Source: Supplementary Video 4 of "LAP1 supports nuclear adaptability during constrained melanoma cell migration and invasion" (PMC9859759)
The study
The authors compare human melanoma cell lines from primary tumours and from metastases, and ask how the nuclear envelope and its proteins relate to migration through narrow pores and invasion into collagen. Part of the work looks at nuclear envelope blebs, local protrusions of the nuclear surface.

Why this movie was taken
It is the live-imaging half of a correlative light and electron microscopy experiment. An unconfined, living WM983B cell (metastatic melanoma line) with a nuclear envelope bleb was filmed on a gridded glass-bottom dish, then fixed so that the same nucleus could be examined by serial block-face electron microscopy. The cell stably expresses GFP-NLS (green), GFP carrying a nuclear localisation signal; its distribution shows where nuclear-targeted soluble protein is. No drug treatment is stated. One panel, one channel, four frames; the printed clock runs from 0 to 6 min, and the methods give 2 min intervals for live imaging. Scale bar 5 µm.

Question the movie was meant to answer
How do the nucleus, its bleb and the GFP-NLS signal behave over the minutes before fixation?

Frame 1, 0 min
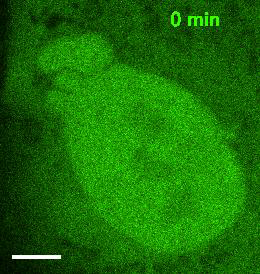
This nucleus belongs to a living metastatic melanoma cell and carries a large bleb at one pole. The nuclear envelope is a double membrane with pores, backed by a lamin meshwork that resists deformation. Importins carry GFP-NLS in through the pores and the sealed membrane retains it, so the reporter shows both where the nuclear compartment extends and whether it leaks. In other cells, blebs form where the lamina is weak or gapped and intranuclear pressure, partly from actomyosin squeezing the nucleus, pushes the envelope outward; such blebs often rupture and spill GFP-NLS into the cytoplasm. The film asks whether this one grows, bursts or reseals before fixation.

At the start, the bleb, roughly 7 by 4 µm, holds GFP-NLS at about the same level as the main nucleus, which suggests that soluble protein fills both, probably through a connection at the bleb's base. Smaller lobes beside it hint that this whole pole is irregular. Dimmer patches inside the nucleus are probably nucleoli. The cytoplasm also holds appreciable GFP-NLS. That could mean an earlier rupture with import still catching up, an ongoing leak, or simply incomplete retention of a small protein; one frame cannot separate these.

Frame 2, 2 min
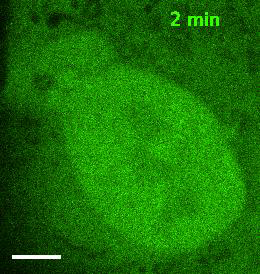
The bleb has most likely ruptured during these two minutes. It has lost about half of the GFP-NLS it held above the cytoplasm, while the cytoplasm beside it, toward the cell edge, has brightened by about a tenth, more than cytoplasm elsewhere. Loss inside with gain just outside is what a hole in the bleb's membrane would produce, as soluble protein escapes down its gradient. A focus shift could dim the bleb, but would not readily explain the brighter cytoplasm, and the rest of the nucleus keeps its outline and level.

The bleb still stands out above its surroundings and keeps roughly its former size, so it has lost contents without collapsing. Its border is hardest to follow on the side where the cytoplasm brightened, which may be where protein is leaving. The main nucleus has dimmed by about 3% next to the bleb but not at its far end, as expected if it has begun to drain through the bleb. Free GFP crosses a nucleus in seconds, so some restriction on passage into the bleb, such as a narrow neck, packed chromatin or internal membrane, probably slows that drainage, while continued import replaces some of the loss. The opening itself is not resolved here, and it could have formed at any time between the frames.

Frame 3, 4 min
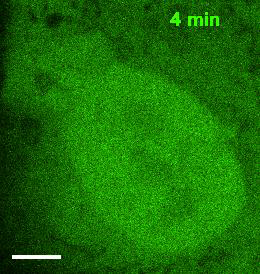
The main nucleus is now losing GFP-NLS throughout, which suggests that it is draining through the ruptured bleb. Its signal falls by about 6% in these two minutes, at the far end as well as near the bleb, while the pole by the bleb stays the dimmest part. Nothing shows that the envelope has resealed: the bleb has not refilled and has dimmed a little further, as have the small lobes beside it.

The bleb nevertheless remains intermediate, still above the cytoplasm and well below the nucleus. That would fit a compartment losing protein through a hole while the nucleus keeps supplying it, though out-of-focus light could add some signal. The cytoplasm has not dimmed to match, and an intact nucleus of the same line filmed at the same interval did not fade, so bleaching is a poor explanation. The nuclear border is paler but about as sharp as before, which argues against a focus change. In proportion the main body loses far less than the bleb did in its first two minutes, partly because it is a much larger reservoir, and probably because passage into the bleb is restricted and import offsets part of the loss.

The nucleus keeps its overall shape, so the lamina and chromatin probably still support it. In other cells, LEM-domain proteins and ESCRT-III help reseal such holes, over a few minutes to a few hours (PMC9512039); neither is labelled here.

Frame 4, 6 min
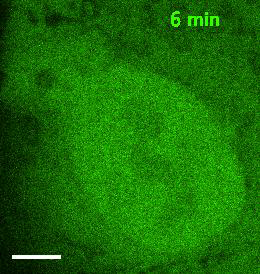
The nucleus still shows no sign of repair, but its loss has slowed sharply. Its main body has dimmed by only about 1% since 4 min, while the bleb and small lobes have faded slightly further. The bleb remains roughly a fifth brighter than the cytoplasm beside it, so it has not emptied to cytoplasmic level. The main nucleus still holds about 1.4 times the cytoplasmic signal. Import and a restricted leak may now nearly balance; a change this small in the main body cannot be separated from bleaching or focus drift.

A seal at the bleb's base could also keep the bleb dim, and import should then begin to restore the main nucleus. No such recovery is visible, but two minutes is too short to exclude it: another nucleus of this line that ruptured abruptly had regained only a modest part of its signal 10 to 20 minutes later.

The nucleus keeps its size and shape, so losing soluble protein has not collapsed it. If fixation followed soon after, electron microscopy would probably catch the bleb's envelope still open, something this reporter can only imply.

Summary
The nucleus keeps GFP-NLS concentrated by importing it through its pores and holding it behind a sealed envelope, so the reporter works as a leak test. At 0 min the nucleus and its large polar bleb hold similar levels, which suggests that both were enclosed and probably connected, although the cytoplasm already contains appreciable reporter. By 2 min the bleb has lost about half of its excess over the cytoplasm and the cytoplasm beside it has brightened, so the bleb's membrane most likely ruptured between these frames; the main nucleus has dimmed only next to the bleb. Between 2 and 4 min the whole main nucleus dims by about 6% and the bleb falls a little further. At 6 min the main nucleus has barely changed again, and the bleb is still about a fifth brighter than the cytoplasm beside it. The loss thus starts in the bleb and reaches the main body later, probably because passage into the bleb is restricted, the main body is a large reservoir and import offsets part of the loss. The main nucleus keeps its size and shape throughout.

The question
The movie answers this largely. The 0 and 2 min frames show the bleb losing GFP-NLS while nearby cytoplasm gains it, which makes rupture the best explanation. The later frames show no refilling of the bleb, a loss from the main nucleus that then slows, and little change in nuclear shape. An intact nucleus of the same line (Supplementary Video 2) does not fade over the same 6 min, so bleaching is unlikely to explain the loss. The bleb does not visibly grow or retract. The movie does not resolve the hole or fix the moment of rupture within the two-minute gap. The electron microscopy in Supplementary Video 3 appears to be this same nucleus, since its outline, three nucleoli and lobed pole coincide; there most of the bleb is a pale compartment whose bounding membrane is discontinuous toward the cytoplasm, which fits an envelope still open at fixation.

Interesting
First, the bleb loses much of its reporter before the main nucleus does. A narrow neck was one possible cause, but in the electron micrographs a lobe of nucleus-like density, about 2 µm wide at its base, fills the part of the bleb nearest the main nucleus, and the pale compartment lies beyond it. Packed chromatin or membrane at that boundary may therefore slow exchange. I am fairly sure of the difference in timing, less so of the cause, because the lobe could have moved into the bleb after filming and it too lies where GFP-NLS fell. Photobleaching the bleb in intact nuclei would measure exchange.

Second, the cytoplasm holds considerable GFP-NLS before the bleb loses its signal: the nucleus is about 1.6 times brighter than the cytoplasm, against about 2.5 in the intact nucleus of Supplementary Video 2. The nucleus may have ruptured earlier, and another nucleus of this line (Supplementary Video 6) does lose its reporter repeatedly. Confidence is low, since display settings, overexpression or out-of-focus light could also explain it. Longer filming and a larger import reporter would help.

Third, the small lobes beside the bleb dim with the main nucleus rather than with the bleb: they change little at 2 min and fade modestly afterwards. They probably belong to the main body, and the electron micrographs support this, showing two lobes there that open broadly into it. Confidence is fairly high. Nearness to the rupture does not by itself empty a lobe; what it opens into does.

